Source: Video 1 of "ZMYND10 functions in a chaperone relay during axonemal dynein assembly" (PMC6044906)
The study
The authors use CRISPR to make mice lacking Zmynd10, a gene linked to the human disease primary ciliary dyskinesia. They study motile ciliated tissues (brain ependyma, airway, oviduct, testis) to find out what the protein does in the building of axonemal dyneins, the motors of motile cilia.

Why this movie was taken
It is the wild-type littermate control for films of Zmynd10 mutant brain. It shows a live coronal vibratome section (400 µm thick) from a postnatal day 11 mouse, kept in DMEM at 37°C and 5% CO2. The target is the ependymal cilia lining the walls of the lateral ventricles, filmed by high-speed video microscopy with a CCD camera. Single greyscale panel; no fluorescent marker is mentioned for this movie. No structures are labelled in the frames. Scale bar 20 µm. Frame rate and real duration are not stated, and no clock is printed.

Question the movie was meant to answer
What, if any, ciliary movement is seen along the ventricle lining of a wild-type mouse at this age?

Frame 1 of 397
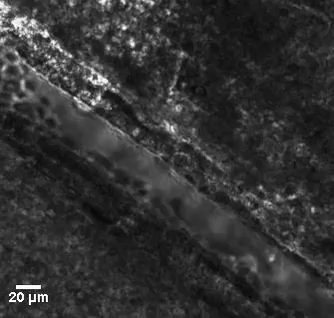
The lateral ventricle's lining is alive in this slice: a narrow, fluid-filled cleft, roughly 30 µm across, runs between two walls of brain tissue. Ependymal cells form each wall and carry tufts of motile cilia into the lumen. In mice these cells arise from radial glia and grow their cilia over the first postnatal weeks, so at day 11 many should be multiciliated, though perhaps not all fully mature.

Each cilium is built on a 9+2 microtubule axoneme. Outer and inner dynein arms use ATP to slide neighbouring doublets, and structural restraints turn sliding into bending. Coordinated beating moves cerebrospinal fluid near the wall. Dynein arms are pre-assembled in the cytoplasm before entering cilia, and the study asks what Zmynd10 contributes to building these motors. This wild-type littermate sets the motility baseline for the mutant.

For now the ventricle is open, and one wall ends in a sharp apical border with a thin, irregular fringe that is probably cilia, without individual shafts clearly resolved. The opposite border is blurrier, probably because it is tilted or out of focus. Rounded profiles at one end may be ependymal cells seen obliquely or loose cells. A single unlabelled frame cannot show whether the cilia beat; that needs change between frames at the border.

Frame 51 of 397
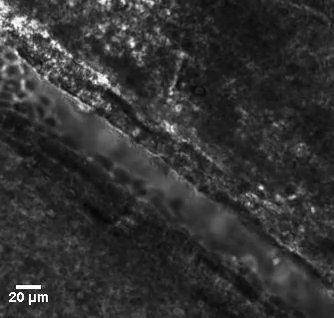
The ependymal cilia are very probably beating, and the fluid around them is moving. Along the sharply focused wall, the fine fringe on the apical surface rearranges almost every frame, with short strands and bright edges appearing, fading and returning without net progress, while the deeper brain tissue holds its place. That pattern fits dynein-driven bending repeating in ciliary tufts better than tissue drift.

Blurred bodies also travel through the view, probably debris carried just above or below the focal plane. One slides about 20 µm along the lumen in three frames, away from the rounded profiles. Another turns in a tight loop over the tissue beyond the granular band, between about frames 22 and 27. Looping paths fit an eddy, as beating tufts could drive, though other currents in the medium are not excluded. Where such bodies pass, the granular layer's texture changes too, so not all of its flicker comes from cilia.

A small bright particle in the lumen rocks about 3 µm to either side along the ventricle, roughly once every 10 frames, and is not carried away. It is probably tethered and driven rhythmically by nearby cilia or fluid. With no frame rate, none of this gives a speed or beat frequency.

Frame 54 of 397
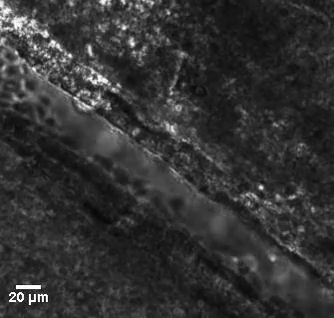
The cilia probably keep beating, and fluid carries a blurred body across the tissue side of this wall. The body passes over the bright cluster at the granular band's tissue-side margin and leaves the band at roughly 9 µm per frame; the bright rod in the tissue beyond the band at the end is this body coming into sharper view. Its passage explains part of the break-up and re-forming of bright patches there, so the band's flicker cannot all be assigned to cilia. A body out of focus bends and scatters light from the tissue beneath it without the tissue moving, and the outline of the wall and most deeper tissue do hold still.

Along the apical fringe, short strands brighten and shift locally, without a resolvable stroke. This is the better evidence for dynein-driven bending, because it sits on the cell surface and returns in place. The particle in the lumen moves about 3-4 µm but stays in the same neighbourhood, part of its rocking.

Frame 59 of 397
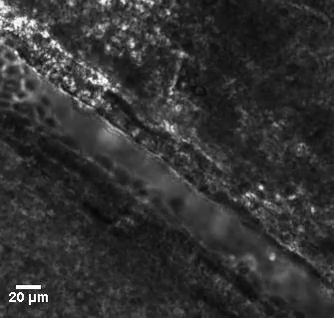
The ependymal cilia are very probably still beating, while the body that looked like a rod turns round and comes back. It travels a little farther over the tissue, reverses within a frame or two, and crosses about 40 µm back to the granular band and its tissue-side margin by the end. A turn this sharp suggests a small eddy, probably in the fluid just above or below the focal plane and probably driven by the cilia.

At the bulge, the bright crescent on the lumen-facing edge is strong at first, weakens, returns and fades again. Farther along the same wall, the fringe dims and brightens too, and in the last frame fine strands lean into the lumen. Return within a few frames, while deeper tissue holds still, fits cilia sweeping through the light path and argues against a slow protrusion of the ependymal cell. Passing bodies may add to the bulge's changes. With so few frames, the spacing of these returns is not a beat frequency.

The lumen particle moves by only a micrometre or two, and the rounded profiles stay put.

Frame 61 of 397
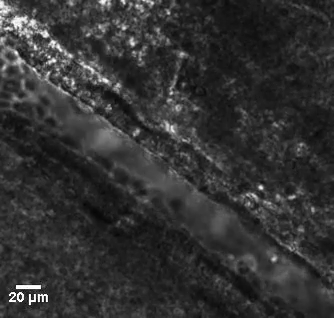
The ependymal cilia are very probably still beating, while a broader disturbance begins to cross the wall. Fine strands just past the bulge change shape in each frame and stay attached to the apical surface, as bending tufts would, but no single shaft can be followed and power and recovery strokes remain unassigned.

In the granular band, the brightest cluster thins to a line along the tissue-side margin, and the bulge's lumen edge fades to a pale crescent, as the diffuse patch in the lumen brightens and spreads. These neighbouring changes come together and shift along the wall toward the rounded profiles, so the likeliest cause is one or more large bodies drifting out of focus over the wall, altering the light for everything beneath. A pale strand in the deeper tissue stays fixed, which rules against movement of the whole slice. The disturbance is weak evidence about cilia themselves, but it suggests that fluid here is moving.

The lumen particle shifts about 2 µm along the ventricle, within its earlier rocking range.

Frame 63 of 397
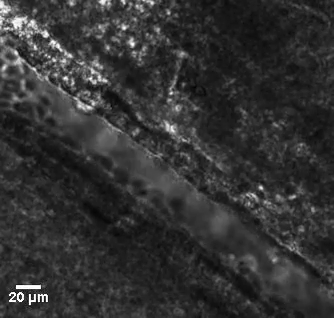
The ependymal cilia are very probably still beating beneath a large out-of-focus disturbance that now lies over the bulge, the granular band and the neighbouring lumen. The bulge's lumen-facing edge brightens within one frame and stays bright in the next, with the wall's outline nearly unchanged, so the ependymal cell itself is not protruding. The brightening spreads over an area much wider than one tuft and keeps shifting toward the rounded profiles, so drifting material is a likelier main cause than cilia of that one cell.

Just past the bulge, the loose fringe ends closer to the apical surface. Ciliary tufts there may be lying flatter, as they would in part of a beat, although the changed light could also sharpen the edge. In the granular band, the line along the tissue-side margin breaks back into patches, probably as the disturbance moves, while the pale strand in deeper tissue holds still.

The lumen particle stays in place but dims, probably by tilting or moving in depth.

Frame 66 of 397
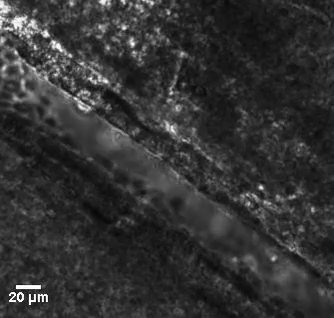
The ependymal cilia are very probably still beating, and strands now stand clear of the wall just past the bulge. Its fringe starts close to the apical surface; strands then lift into the lumen, and by the end one forms a small hook or loop roughly 5-7 µm from the wall. That reach and curvature are plausible for ependymal cilia bent by dynein-driven doublet sliding. However, the large out-of-focus disturbance is still crossing this stretch of lumen, where the diffuse patch is unusually bright, and a passing body could draw or complete a loop optically. The hook is therefore only suggestive, and I cannot follow one shaft through a stroke.

Farther along the same wall, a fine strand stands off the surface in the middle frames and then fades, so activity is not confined to one tuft. The bulge stays bright throughout under the same disturbance, so its brightness does not mark each beat.

The lumen particle brightens again in nearly the same place, favouring reversible tilt or depth movement over being carried away.

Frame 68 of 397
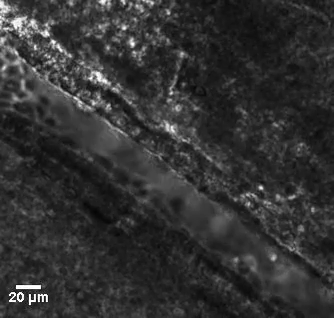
The ependymal cilia are very probably still beating: the hook standing in the lumen is gone one frame later, leaving a sharp, bright line against the apical surface, and by the last frame fine strands separate from that line again. Change on every frame is what cilia bent to and fro by dynein sliding would give. Frames may, however, be sampling different beats, so lifted and flat states cannot be put in stroke order.

The light around the tuft changes just as fast. The diffuse patch in the lumen dims sharply as the hook disappears, and at the bulge the bright crescent holds for one frame, then breaks up, together with a ring-like profile just behind it. One cause affecting all these places is most simply the large out-of-focus body moving off, so the hook's loss may partly be its departure too. The bulge's outline stays in place, which argues against movement of the cell.

The lumen particle stays put.

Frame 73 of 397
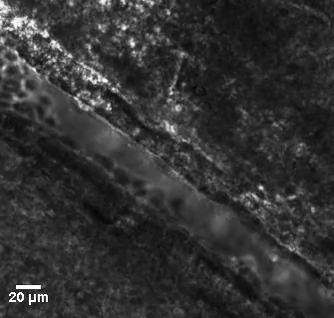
The ependymal cilia are very probably still beating, with the bulge and the tuft beyond it both changing almost every frame. The tuft's sharp line against the apical surface sheds short strands, closes up and sheds them again, as dynein-driven bending of attached cilia would produce. Changes this quick relative to the sampling mean beats may be undersampled, so apparent rhythm or direction could mislead.

Moving material is again part of the scene. A compact bright body appears in the tissue beyond the granular band one frame before the end and jumps about 15 µm toward the band by the last frame, at the same site where an earlier body turned. A fixed tissue structure would not do this, so a recirculating current over the wall is plausible. The bulge's crescent also brightens, weakens and returns, but passing bodies could contribute.

In the lumen beside the tuft, the diffuse patch changes strength while the wall stays put; cilia or other attached material out of focus, or passing shadows, could all do this. The lumen particle dims again in nearly the same place.

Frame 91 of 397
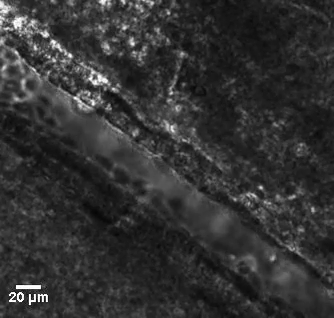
The ependymal cilia are very probably still beating, and the activity is sustained rather than a brief burst. The fringe past the bulge switches many times between a line on the apical surface and fine strands leaning into the lumen, with no net displacement of the wall.

Fluid keeps bringing bodies over the tissue side. The body seen at the start moves onto the tissue-side margin of the granular band within about three frames, and near the end another makes a similar short loop there and turns back over the tissue. The bright cluster at that margin spreads and tightens as they pass, so its changes probably report drifting bodies more than ciliary tufts. This also explains why the cluster and the bulge do not change together, without needing tufts at different phases.

The diffuse patch in the lumen weakens and recovers but stays beside the same stretch of wall, so something attached but out of focus, possibly cilia, remains there. The lumen particle rocks within about 5 µm, probably tethered, while the rounded profiles hold position.

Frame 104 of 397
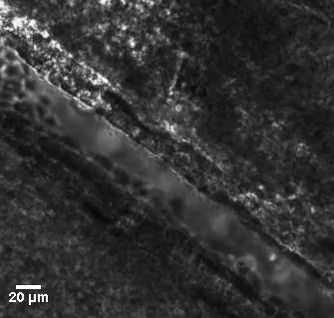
The ependymal cilia are very probably still beating. Past the bulge, strands leave the apical surface repeatedly, in about every second or third frame, and in the last frames fine strands again reach several micrometres into the lumen. Repeated lifting at the same site favours attached cilia bent by dynein over passing debris, though the stroke between these positions is not resolved.

Meanwhile a body crosses the tissue side of the wall. From about frame 99 it moves from beyond the granular band back along its tissue-side margin, toward the rounded profiles, covering roughly 25 µm in five frames. Several bodies have now used this short stretch, which fits a persistent eddy near the wall.

At the bulge, the bright crescent narrows midway, broadens again, then joins a nearly continuous bright line along the neighbouring wall. Cilia there may be lying close to the surface together, but this single moment does not establish a coordinated wave. The rounded profiles keep their places. The lumen particle dims, then recovers within a few micrometres.

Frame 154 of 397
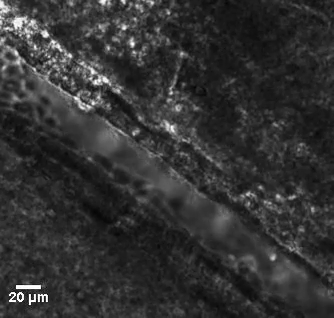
The ependymal cilia are very probably still beating at the same sites, and the current beside them now shows a repeating path. Bodies over the tissue side of the wall travel back along or across the granular band's margin, turn over the tissue and come out again, with fresh circuits roughly every 15 frames; single legs cover about 35-45 µm at 8-9 µm per frame. Repeated loops in one place fit a persistent vortex, which tufts beating against a confined space could well sustain. Convection or the tilt of the slice could shape it too, since the forces are not measured.

Past the bulge, the fringe settles as a line on the apical surface and sends strands into the lumen many times. Attached cilia bent by dynein sliding explain this best, though the strokes cannot be ordered.

The bulge switches between a pale crescent and a compact, bright edge without advancing into the lumen, so it is not a growing protrusion. The lumen particle rocks about 2-3 µm to either side roughly every 10 frames and ends almost where it began, so it is probably tethered and rhythmically driven rather than simply sitting in still fluid.

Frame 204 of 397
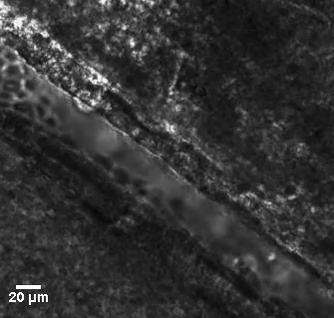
The ependymal cilia are very probably still beating halfway through the recording. Sustained motion implies that these wild-type axonemes still have ATP and working dynein arms.

The eddy over the tissue side continues. A body crosses to the upper end of the granular band early in the interval, covering close to 60 µm in four frames, and others later move back over the tissue, turn and return to the band's margin. The tissue-side cluster gathers and thins as bodies pass, and the bulge is not locked to it. That mismatch needs no difference in beat phase between tufts, because the drifting bodies alone would produce it.

Past the bulge, the fringe alternates between fine strands and a line and ends as a thin line close to the apical surface. The lumen particle keeps rocking by about 2 µm to either side, roughly every 13 frames, and ends within about 1 µm of where it started. A second bright spot near the opposite wall shifts only a few micrometres. Tethered markers like these do not follow the flow, whereas the free bodies do.

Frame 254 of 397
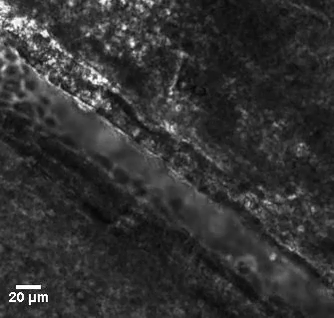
The ependymal cilia are very probably still beating, and transport along the ventricle becomes plain. From about frame 234, blurred bodies enter beside the rounded profiles and travel along the lumen past the bulge and the tuft, well over 100 µm in some 15 frames. A companion over the tissue side runs the same way until it nears the far stretch of wall around frame 250. These are free, out-of-focus bodies carried with the fluid, away from the rounded profiles. Ciliary beating is the likely driver, but convection in the medium cannot be excluded and the missing frame rate leaves the speed unknown.

Farther along the same wall, the fringe ends frayed, with short strands leaning into the lumen. Nearer the bulge, strands loosen midway and settle close to the surface again. Tufts in different postures fit local dynein-driven bending, but do not show a travelling wave.

The diffuse patch is crossed by streaks as the bodies pass, so part of its weakening and recovery is theirs. The bulge pales and brightens without net growth. The lumen particle stays tethered, rocking along the ventricle while other material passes.

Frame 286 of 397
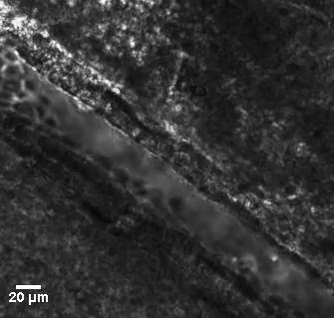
The ependymal cilia are very probably still beating, and the flow beside them reverses. At the start, bodies that had reached the far stretch of wall turn and run back along the lumen toward the active tuft, about 50 µm and more at 8-10 µm per frame. Near frames 280-285 another crosses the lumen the opposite way, away from the rounded profiles, about 85 µm in five frames. Movement both ways in one cleft fits recirculation, not a single stream carrying fluid through.

Past the bulge, the fringe loosens into short strands, then lies again as a thin line on the apical surface, as expected if dynein keeps bending attached tufts. Two frames before the end, a ring-shaped shadow crosses the diffuse patch, so changes in that patch are partly passing bodies. At the end, the granular band's tissue-side cluster thins to a line under a dark shadow, again probably drifting material instead of a tuft changing phase.

The bulge rounds and flattens without growing. The lumen particle ends within about 2 µm of its start, still tethered.

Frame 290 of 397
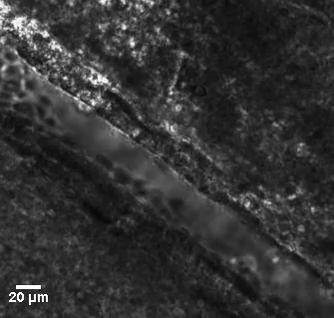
The ependymal cilia are very probably still beating, and the tuft past the bulge shows one excursion and return. Its fringe lies as a line on the apical surface at first, frays into fine strands reaching several micrometres into the lumen midway, and is back against the wall one frame later. An excursion this brief fits dynein-driven bending better than slow cell movement. It may still join parts of different beats, so it gives neither a beat period nor a stroke direction.

The diffuse patch in the lumen beside this tuft strengthens during the excursion, stays bright for one frame after it, then weakens near the wall; out-of-focus cilia or passing bodies could both do this.

Across the granular band, a dark shadow slides from the tissue-side cluster toward the tissue and the upper end of the band, and the thinned line gathers back into a compact cluster behind it. The order suggests that a drifting body had masked the cluster. It also moves toward the rounded profiles, as earlier bodies on this side often did. The lumen particle shifts about 2 µm within its rocking range.

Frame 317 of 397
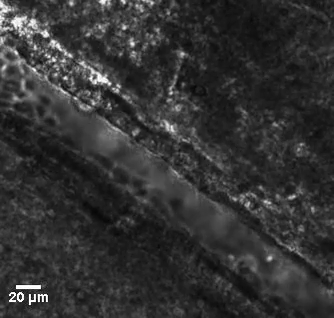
The ependymal cilia are very probably still beating, and fluid-borne bodies are now passing on both sides of the wall. Early in the interval a compact, rounded bright body a few micrometres across, with a faint halo, appears for a single frame just off the wall beside the active tuft. Other blurred bodies cross the same stretch of lumen, so it is probably one of them coming briefly into focus, though material swung by the cilia is possible.

From about frame 302, another disturbance moves along the lumen away from the rounded profiles, some 55 µm in seven frames. At nearly the same time a bright, haloed body creeps the other way over the granular band, along its tissue-side margin, and leaves past its upper end by frame 314. Outward over the lumen and back over the band is what one recirculating eddy would give.

The fringe keeps shifting between a line and short strands on the apical surface, as expected of bending cilia. The bulge's crescent flattens, rounds and brightens without growing. The familiar lumen particle wavers back and forth and ends about 4-5 µm from its start, at one extreme of its rocking.

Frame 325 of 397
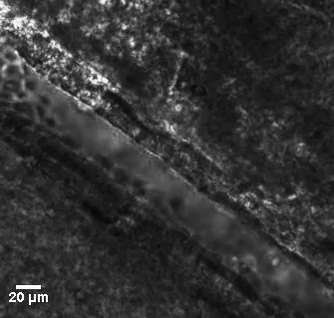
The ependymal cilia are very probably still beating. Past the bulge, the fringe stays mostly as a line on the apical surface, then frays at the end into fine strands leaning into the lumen beside the diffuse patch, as dynein-driven bending of an attached tuft would produce. The compact body seen earlier does not return, while the patch weakens over the last frames.

Over the tissue beyond the granular band, blurred bodies drift several tens of micrometres toward the rounded-profile end, the same return direction seen on this side before. A dark shadow also lingers briefly over the band behind the bulge. The bulge's crescent brightens midway and flattens into the wall at the end, but with shadows passing this close it is weaker evidence for beating than the fringe. Fine detail in undisturbed tissue stays equally sharp, so a general focus shift is unlikely.

The lumen particle moves about 5 µm along the ventricle, mostly in the last few frames. That is one swing of its rocking, so it remains tethered motion and not the start of transport.

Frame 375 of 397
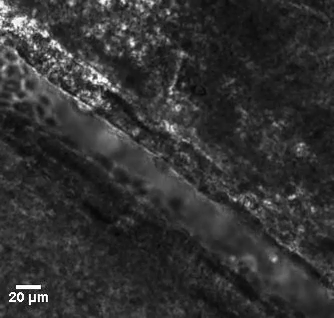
The ependymal cilia are very probably still beating, and a drifting body now makes a loop right over the granular band. It enters from the tissue side near frame 331, moves across the band toward the bulge as a bright, granular patch, turns by about frame 336 and leaves along the tissue-side margin toward the rounded-profile end within a few frames. The ependymal surface beneath is unchanged afterwards, so this is material carried in the fluid, not a tuft or a cell changing shape. Around frames 346-352 further bodies move about 50 µm over the tissue in the same return direction, so the eddy persists.

Past the bulge, the frayed fringe settles along the apical surface, sends fine, dark-edged strands into the lumen repeatedly, then frays again. Repeated excursions from the same place fit attached cilia bent by dynein, though their stroke remains unresolved.

The diffuse lumen patch changes strength without following the fringe, so the two are not tightly coupled. The lumen particle keeps rocking about 2 µm to either side and brightens again, which favours tethering.

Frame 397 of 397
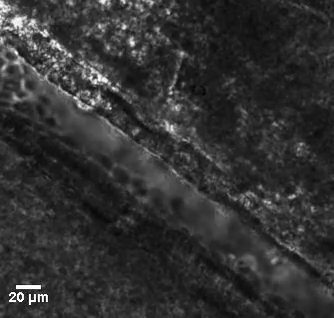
The ependymal cilia are very probably still beating when the recording ends; the wall's frame-to-frame activity has not faded. Past the bulge, the fringe frays into short strands partway through, then finishes as a thin, bright line on the apical surface. Farther along the same wall, a fine brush of strands leans into the lumen in the last frame, so neighbouring tufts again hold different postures, as local dynein-driven bending would produce. The bulge pales and brightens without growing.

In the last three frames a dark, soft-edged shadow lies over the diffuse lumen patch, which dims sharply. The dimming is mainly local, so another out-of-focus body is its likeliest cause, with at most a slight change of focus. The lumen particle keeps rocking within a few micrometres, probably on a tether moved by nearby cilia or fluid.

For this wild-type ventricle, the movie supports sustained local ciliary motility at day 11, together with fluid that carries free bodies along and around the wall. True beat frequency, stroke direction and flow speed remain unmeasured, because no frame rate is given and single shafts are not followed.

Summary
Ependymal cells line the ventricle, a cleft of fluid roughly 30 µm across, and bear motile cilia. In each axoneme, dynein arms use ATP to slide neighbouring doublets, and structural restraints turn sliding into bending. In vivo, coordinated beating helps move cerebrospinal fluid near the wall.

No clock is given, so times are frame numbers. Throughout, the fringe on the sharply focused wall changes almost every frame while deeper tissue holds still: strands leave and rejoin the apical surface dozens of times past the bulge, with no fading by the end. A particle in the lumen rocks 2-3 µm to either side about every 12 frames without being carried away. Free, blurred bodies do travel, probably just out of focus, at roughly 8-17 µm per frame. They run along the lumen away from the rounded profiles (about 234-250, 280-285, 302-309), sometimes turn back (252-262), and often return or loop over the granular band and tissue (49-59, 99-110, 127-151, 303-314, 331-341). Their shadows explain many changes in the band, the bulge and the lumen patch, notably at 59-68.

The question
The movie answers largely yes. Wild-type ependymal cilia at day 11 very probably move: the fringe repeatedly frays, lifts and flattens at fixed sites, several small sites near the wall flicker at their own steady rhythms, and fluid beside the wall carries debris. The hook at frame 66 is weaker evidence, because a large body was passing. In the Zmynd10 mutant film from the same study, the wall varies about 1.6% from frame to frame against 12% here, and no body is carried along, although framing and optics differ.

Individual shafts were not followed through a cycle. Rat ependymal cilia were measured at about 36 Hz at 37°C (PMC3555703), so slow rhythms seen here could be aliases of faster beats. Beat frequency, waveform, stroke direction and coordination remain unknown. The driver of the flow is inferred, not measured.

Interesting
1. Free bodies circulate: outward and back along the lumen, and mostly back toward the rounded profiles over the tissue side, with repeated loops roughly every 15 frames around 95-160. Tufts beating in a cut, confined space may set up a vortex, and at this age stroke directions may not yet be aligned. I am confident of the movement, moderately of the ciliary cause; convection is the rival. Microbeads tracked at several depths, at a known frame rate and after blocking dynein, would test it.

2. The tethered particle rocks with a period near 12 frames, and the wall edge about 20 µm away flickers with a period near 11, while spots in the tissue behind the wall repeat every 3-4 frames. Separate tufts may beat at their own rates. Confidence is moderate that these are real rhythms and low that they are true beat frequencies. Filming the same sites at two frame rates would expose aliasing.

3. The sharply focused wall shows an active fringe, whereas the facing wall shows dark, rounded profiles and no resolved fringe. The walls could differ in ciliation or maturity, but tilt or focus may explain everything, so confidence is low. Refocusing on the facing wall, then staining both for acetylated tubulin and FOXJ1, would decide.

